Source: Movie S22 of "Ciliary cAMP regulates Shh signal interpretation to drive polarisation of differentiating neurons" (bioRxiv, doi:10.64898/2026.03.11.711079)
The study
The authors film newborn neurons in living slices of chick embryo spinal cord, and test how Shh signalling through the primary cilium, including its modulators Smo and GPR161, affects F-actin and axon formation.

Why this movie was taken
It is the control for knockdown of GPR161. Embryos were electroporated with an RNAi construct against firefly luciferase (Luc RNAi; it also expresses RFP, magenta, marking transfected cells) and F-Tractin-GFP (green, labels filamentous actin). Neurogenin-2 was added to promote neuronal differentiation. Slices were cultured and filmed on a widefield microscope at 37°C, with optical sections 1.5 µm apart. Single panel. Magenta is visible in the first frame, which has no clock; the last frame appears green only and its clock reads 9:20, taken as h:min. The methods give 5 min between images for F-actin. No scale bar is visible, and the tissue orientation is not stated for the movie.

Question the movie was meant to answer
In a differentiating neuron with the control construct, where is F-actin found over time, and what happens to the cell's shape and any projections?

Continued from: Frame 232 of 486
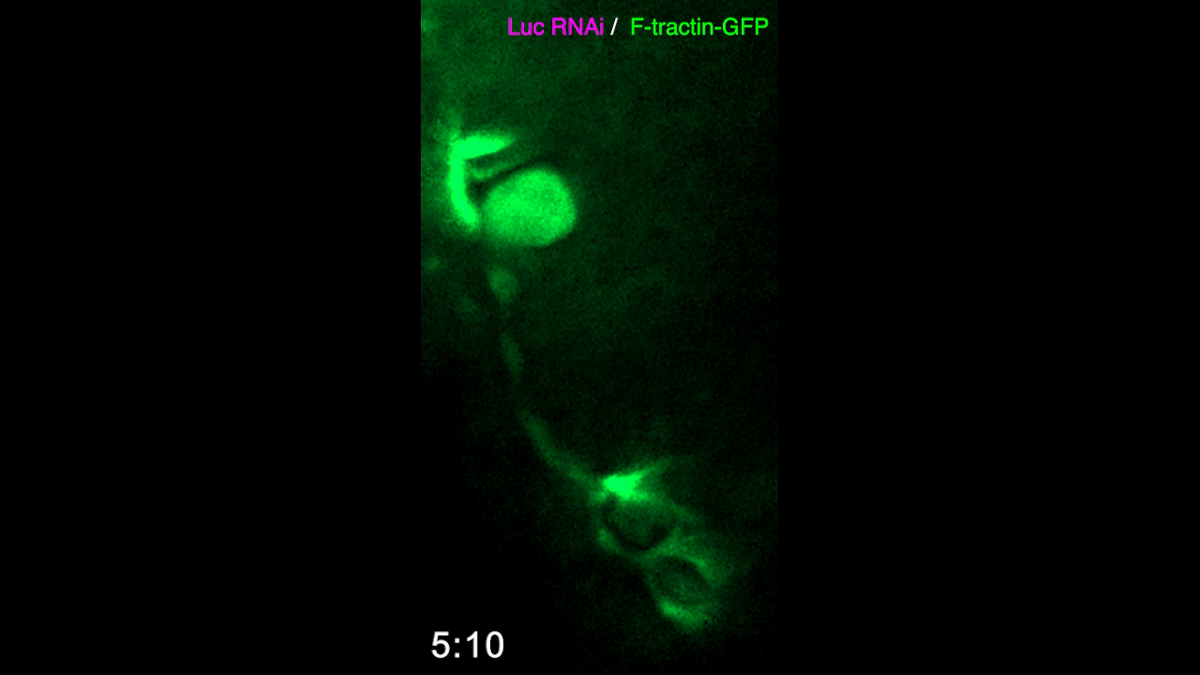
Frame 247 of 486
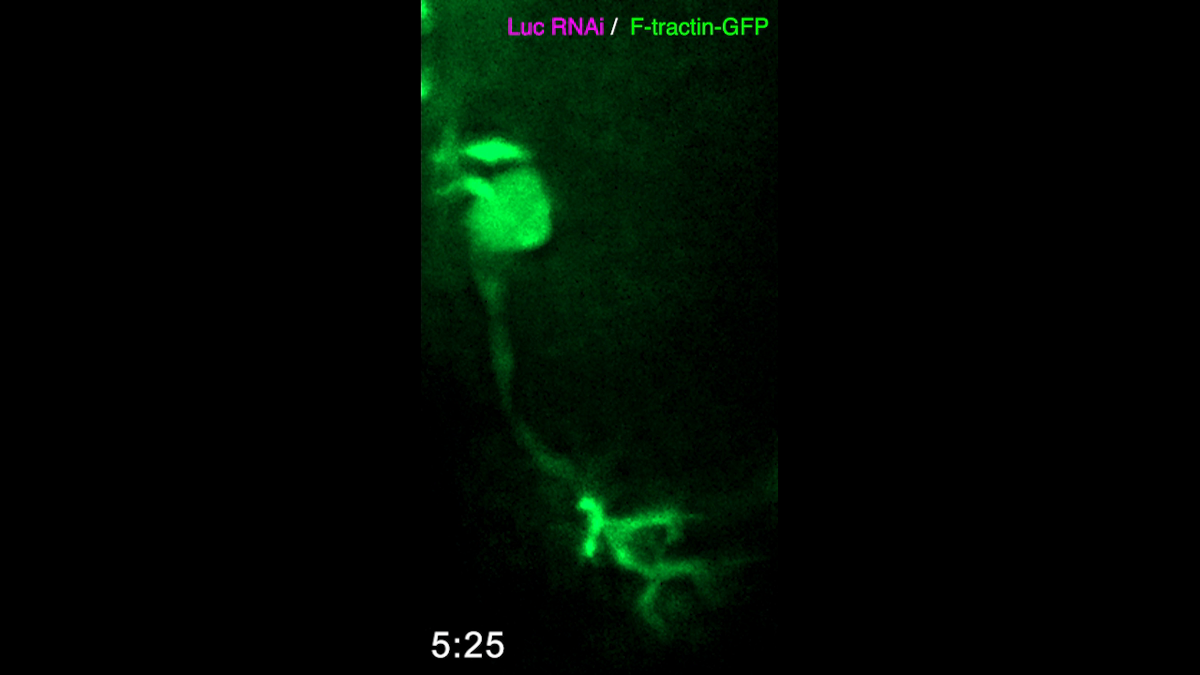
The neuron is re-engaging its soma with the single process while its distal end shifts from broad outlines to branched, finger-like protrusions. At 5:15 the proximal shaft was still broken into faint swellings. By 5:20 the soma had become angular and tapered into the shaft, which is continuous and thicker at 5:25. Renewed tension or cytoplasm entering the shaft could explain this, though better focus would also help.

Distally, the F-actin hub condensed at 5:15, then became a short bar with limbs and moved slightly away from the soma. The farther rounded space opened by 5:25 and became a forked limb with long, thin filopodia. Actin-rich margins of a thin sheet, or filopodia that had curved together, now seem likelier than wrapping around a cell. The outer front advanced little, so this is mainly exploration.

The bracket behind the soma broke up: its spine faded, leaving a separate spindle and a bright arm overlapping the soma. That fits a neighbour's shifting protrusions, but an actin-rich protrusion of this soma is also possible.

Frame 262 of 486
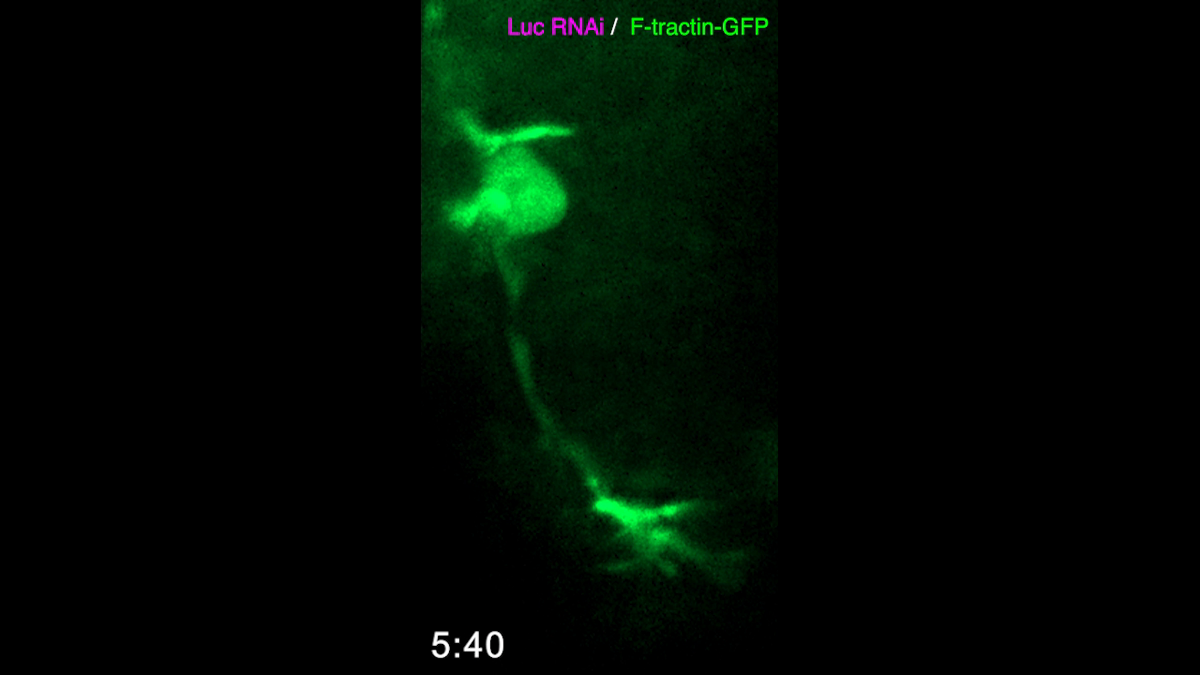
The neuron is gathering its distal protrusions into one growth cone while short-lived actin protrusions appear around its soma. At 5:25 a bar and a separate forked limb marked the distal end; by 5:30 F-actin had concentrated in a hub between them, and by 5:40 the shaft runs into a single bright wedge with splayed filopodia. This favours one broad growth cone over sister branches. Its reach has not increased, so it is reorganising, perhaps as actin bundles are drawn together. The shaft's bend has eased, consistent with tension.

At the soma, the bright arm was gone by 5:30, when a brush appeared on the opposite side; that faded by 5:35, and a stubby protrusion emerged on the first side by 5:40. The latter two have a bright focus over the soma. They could be this soma's own protrusions, but a neighbour's process crossing above or below it would look the same in this widefield view, so their ownership is unresolved. The soma narrows toward the spindle behind it, which has thinned and joined a strand leading away. It could be a neighbour's process or a trailing process of this neuron.

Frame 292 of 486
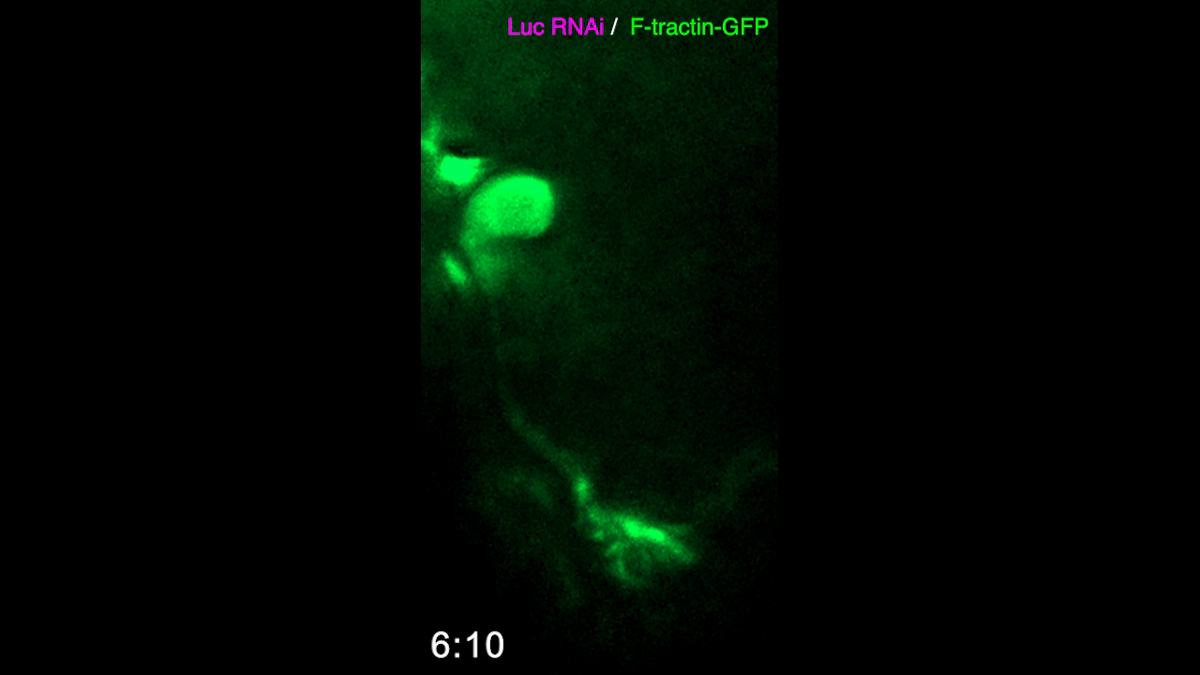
The neuron is feeding one corner of its soma into the single process while its growth cone keeps exploring without net advance. By 6:05 this corner curves into a broad, dim base, giving the soma a comma shape. Cytoplasm may be filling this base, though better focus could also reveal it. The cell body itself has not clearly moved toward the process, because the growth cone shifted with it. The shaft beyond has become very faint and more bent, so added tension is not evident; its earlier gaps closed again.

The bright protrusion over the soma became a rounded mass at 5:45, slid to the base of the process, sent a thin filopodium beneath the soma at 5:50, and lay apart as a small spindle by 6:05. The structure behind the soma pulled back, then thickened, separated by a dark gap. I now favour neighbouring cells' processes over this soma's own protrusions, although out-of-focus links could be hidden.

Distally, the growth cone narrowed at 5:50, fanned into a brush by 6:05, then compacted into a wedge. A persistent F-actin focus marks its neck, and its longest filopodia have withdrawn.

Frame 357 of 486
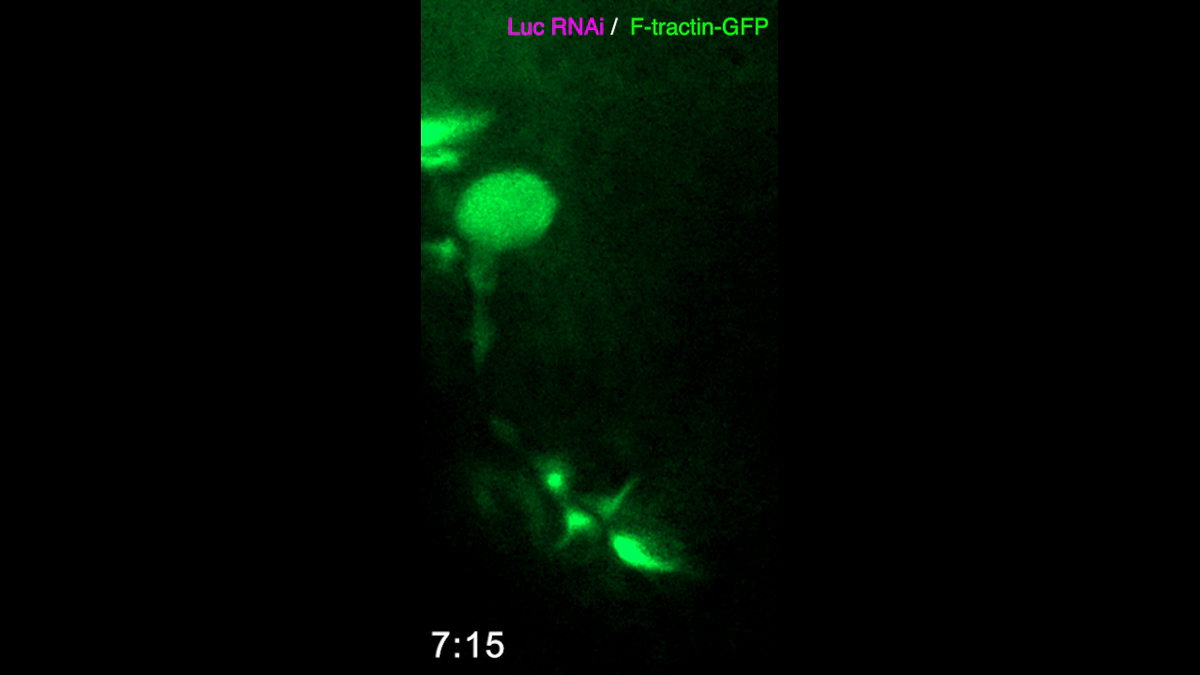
The neuron stops funnelling its soma into the process: the cell body rounds up while the shaft and growth cone keep remodelling. At 6:20 the soma was angular over a broad, dim base; by 7:00 that base had narrowed, and the soma is now a smooth oval. So the funnelling I described at 6:10 did not lead to sustained translocation. F-actin brightened transiently at one soma corner at 6:40–6:50, perhaps a local cortical contraction. Swellings appeared along the shaft from 6:30, possibly outgoing cytoplasm or actin patches, though individual ones cannot be tracked confidently. The shaft's new gap probably reflects low signal or focus, as before.

The growth cone spread into a cross by 6:40 and a star with long filopodia by 6:50. By 7:15 its F-actin has split into a bright, tapered leading wedge, a side spike and proximal foci. That could precede directed advance, but its reach has barely increased.

The structures around the soma changed shape independently and remain separated by dark gaps, strengthening the case for neighbouring cells' processes.

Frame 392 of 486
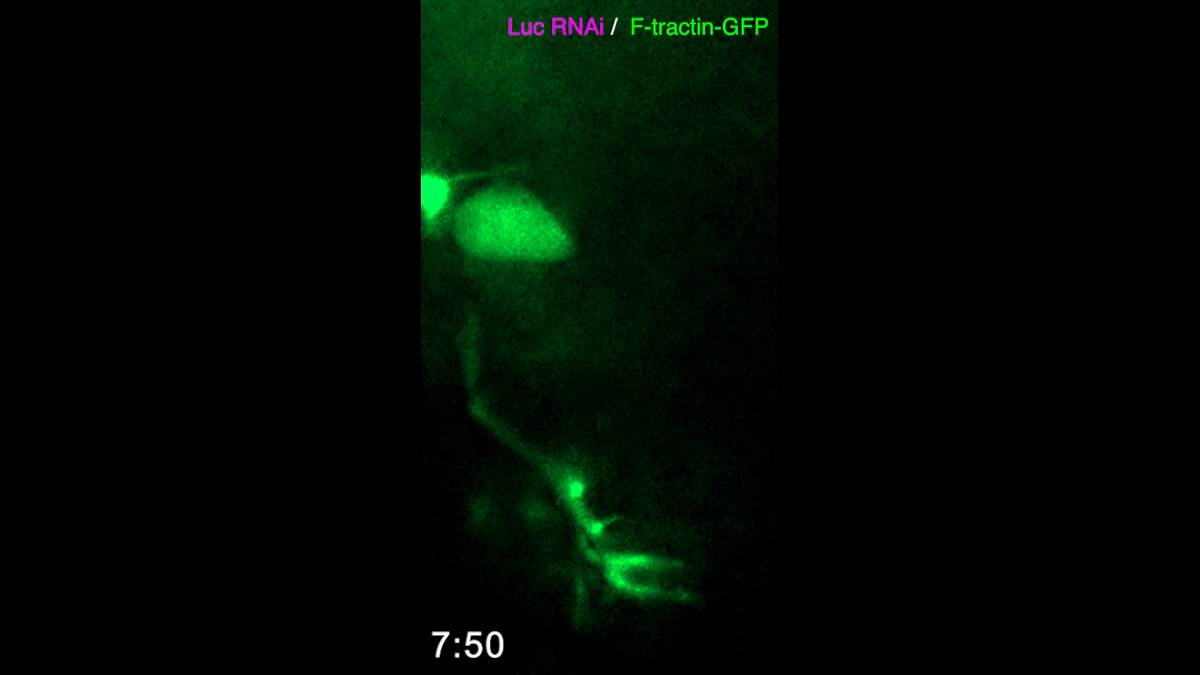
The neuron is repeatedly gathering F-actin at one soma corner, away from the process and from the neighbouring structures, but builds no lasting projection there. The oval soma became pointed by 7:20, brightened at that corner by 7:25, formed a small beak at 7:35 and a blunt, bright cap at 7:40. By 7:50 the cap was gone, although the soma still tapers. Local actin assembly pushing the membrane, or cortical contraction, could explain this; an abortive protrusion seems likelier given the beak.

The process was traceable to the soma at 7:30, then its base faded; the present gap probably again reflects low signal or focus, though a break cannot be excluded. The growth cone's leading wedge became a star at 7:30, then a two-limbed fork by 7:50, without net advance, so the wedge did not herald extension.

The structures flanking the soma met in a common hub by 7:35, suggesting one neighbouring cell, which has since compacted.

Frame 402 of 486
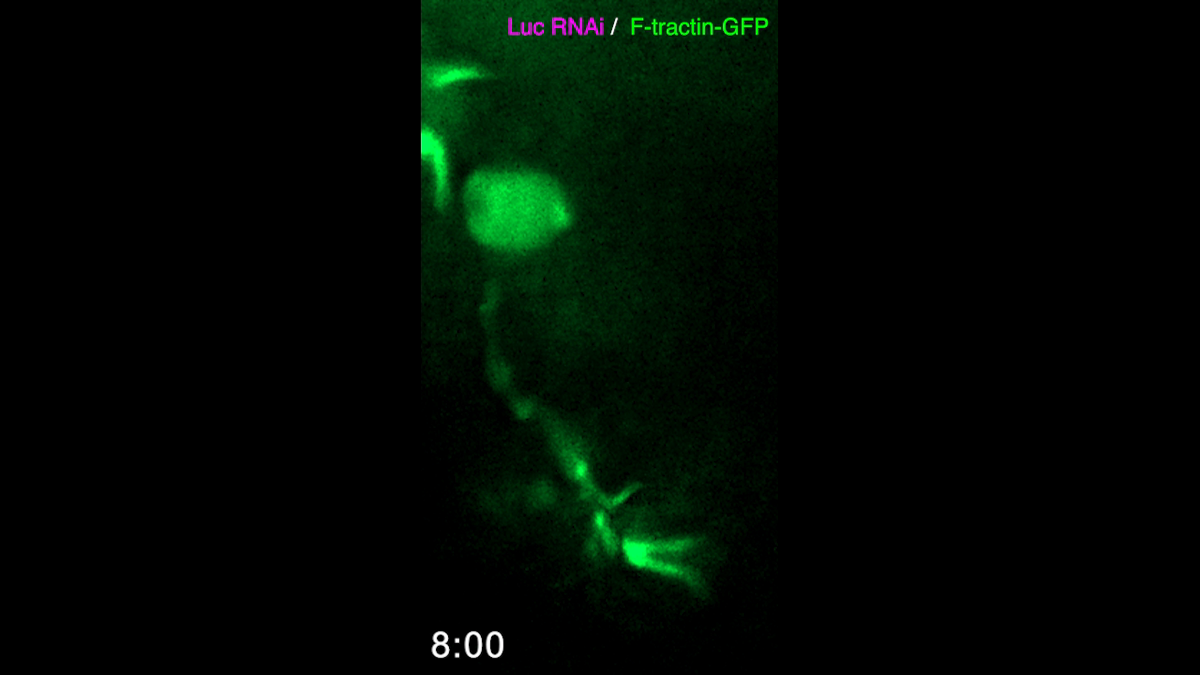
The neuron's single process is straightening while F-actin at its growth cone gathers forward. Actin collected in a mid-shaft bead with a fine side filopodium at 7:55; by 8:00 that filopodium is gone, separate swellings remain, and the sharp bend has eased. Tension could be pulling the shaft taut, but the soma has not drawn away from the growth cone: the two shifted together, as in drift of the slice. A gap at the base of the process persists, so its pull on the soma cannot be judged.

Distally, the two-limbed fork filled into a wedge by 7:55, then condensed into a bright hub with two limbs. The hub lies farther out, but the limb tips have hardly advanced, so actin is being concentrated towards the front rather than the cone clearly extending. The trailing filopodium withdrew as a side spike lengthened.

The soma's tapered corner blunted, then regained a small actin-rich nub by 8:00, supporting recurrent, short-lived cortical actin assembly there. The neighbour's thin filopodium over the soma is gone; its two actin-rich arms now flank a dim mass, possibly its cell body.

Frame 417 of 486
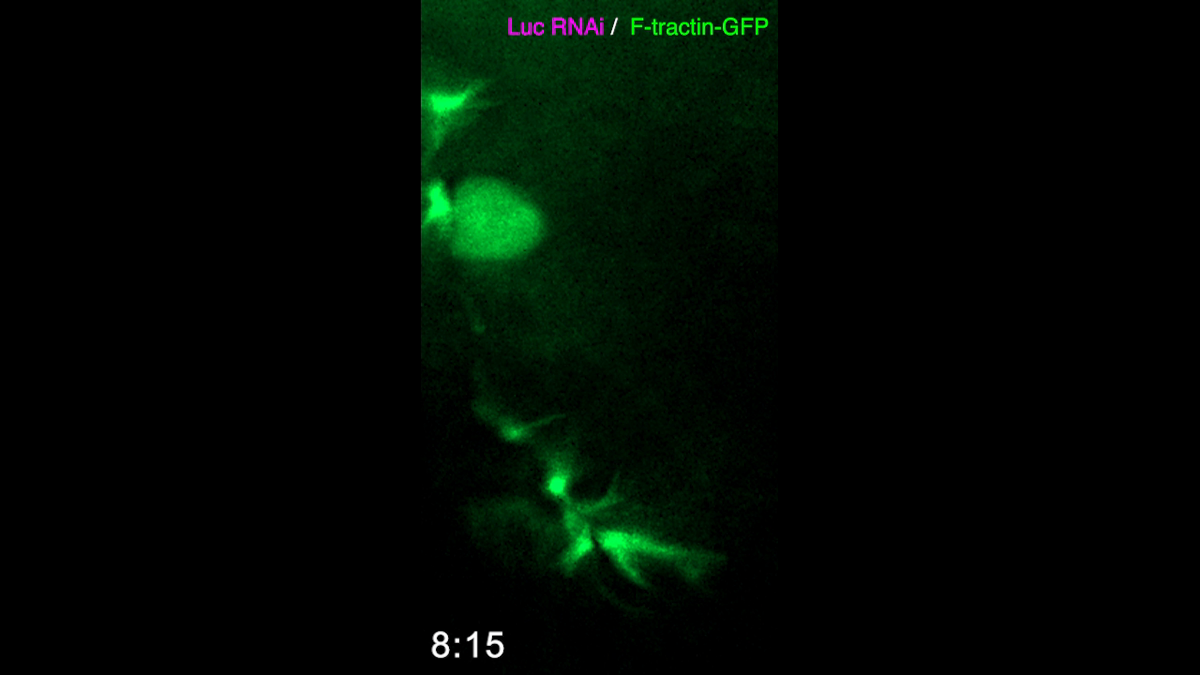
The neuron's growth cone is now lengthening a leading protrusion while its shaft loses the straightening I described at 8:00. The hub's two limbs merged into a blunt wedge by 8:05, which stretched forward by 8:10; at 8:15 its longest limb reaches slightly beyond the earlier tips. Because the hub itself sits slightly farther back, this is probably actin polymerisation and bundling at the front, not yet advance of the whole cone.

Behind it, F-actin condensed into a bright bead at the neck by 8:10. A mid-shaft focus sends out a new fine filopodium at 8:15, supporting the idea that such patches seed side protrusions. The shaft is kinked again and very faint near the soma, so sustained tension looks unlikely.

The soma lost its nub by 8:05, rounded, then tapered on that same side by 8:15 without a bright actin cap. It shifted sideways as the neighbour's arm compacted against it; contact is possible, but shared drift or overlap in depth could contribute.

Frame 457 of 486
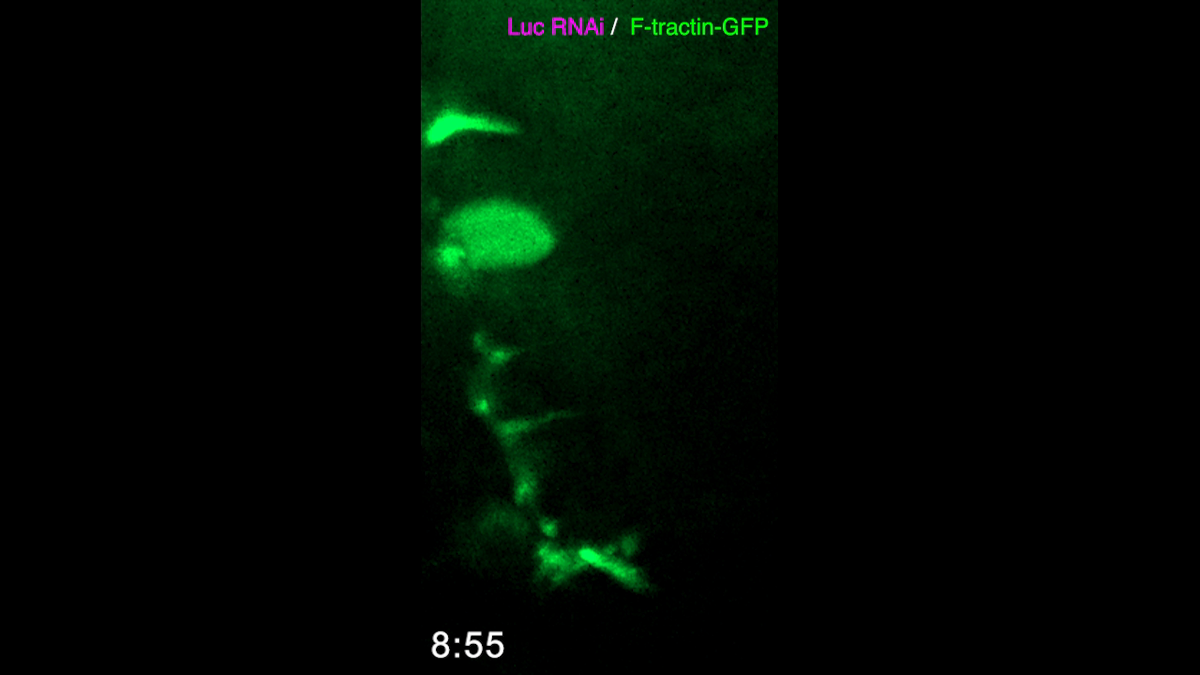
The neuron's growth cone extends its leading limb, then withdraws it, so the protrusion at 8:15 did not become lasting advance. The limb reached slightly farther by 8:25, with F-actin splitting into separate foci, and stayed long and thin at 8:35. It then shortened, leaving a compact bar by 8:55. Actin disassembly, retrograde flow and weak adhesion could all contribute. The cone's nearer lobe fanned out short limbs, then shrank too.

Behind it, the side filopodium thickened by 8:20 and is still present at 8:55, outlasting most earlier ones; it could seed a branch, but it has not lengthened steadily. Another short protrusion appeared nearer the soma by 8:25. The neck bead was still compact and bright at 8:45, then dimmed sharply by 8:50 as foci appeared along a straighter shaft, suggesting local actin turnover, perhaps under renewed tension.

The soma elongated, but most of its shift at 8:55 is shared with the growth cone, so it is not clearly translocating; its base remains too dim to trace. The neighbour's near arm shrank to a small focus overlapping the soma while its other arm thickened into a spike.

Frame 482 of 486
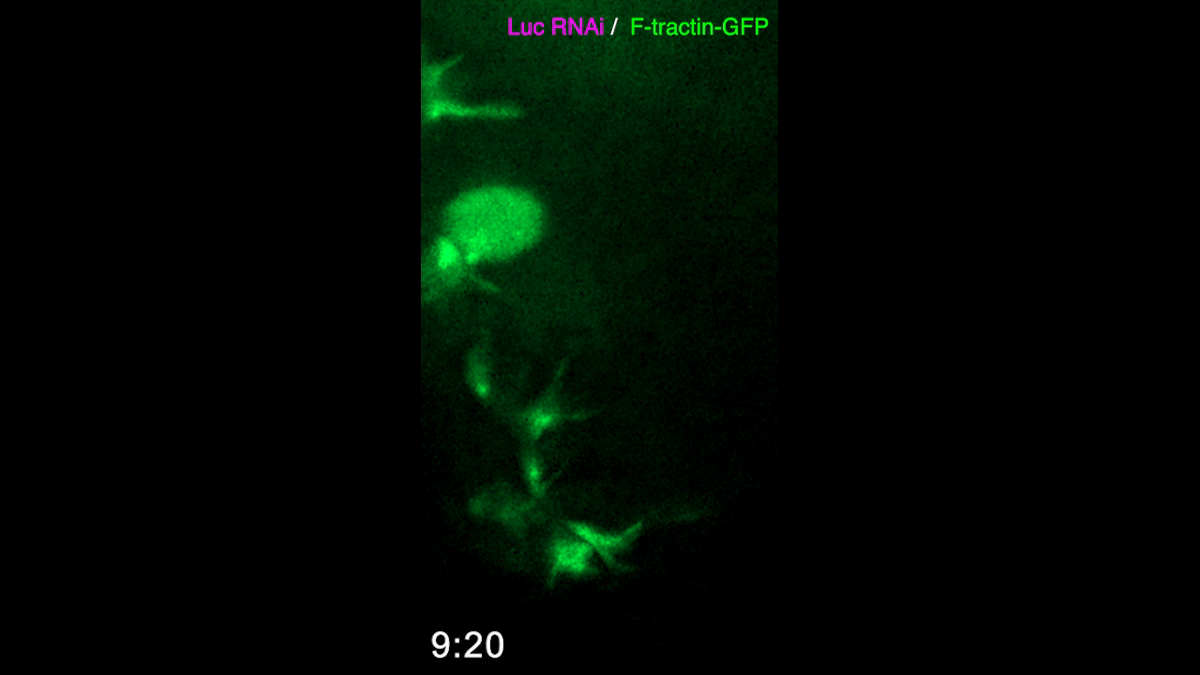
The neuron is building a second protrusive site midway along its process while the growth cone changes direction without net advance. The persistent side filopodium lengthened and thickened at 9:00, shortened at 9:05, then regrew from a triangular F-actin base by 9:10. By 9:20 that base is a bright hub with two diverging filopodia, strengthening the case for a nascent branch. Microtubule entry, often needed to stabilise a branch, is unlabelled.

The growth cone pushed out a new leading limb at 9:00, which thickened by 9:05, thinned to one arm of a fork by 9:15 and was lost by 9:20. The cone now has a compact hub, a bent limb and a long, faint filopodium reaching sideways, consistent with exploration.

The soma rounded, without clearly moving relative to its process. A fine filopodium now emerges beneath it, from either its margin or the neighbour's focus. The process base remains untraceable, so the link is unconfirmed here. Over the movie, F-actin concentrates mainly in transient foci and protrusions, and one process outlasts the side process.

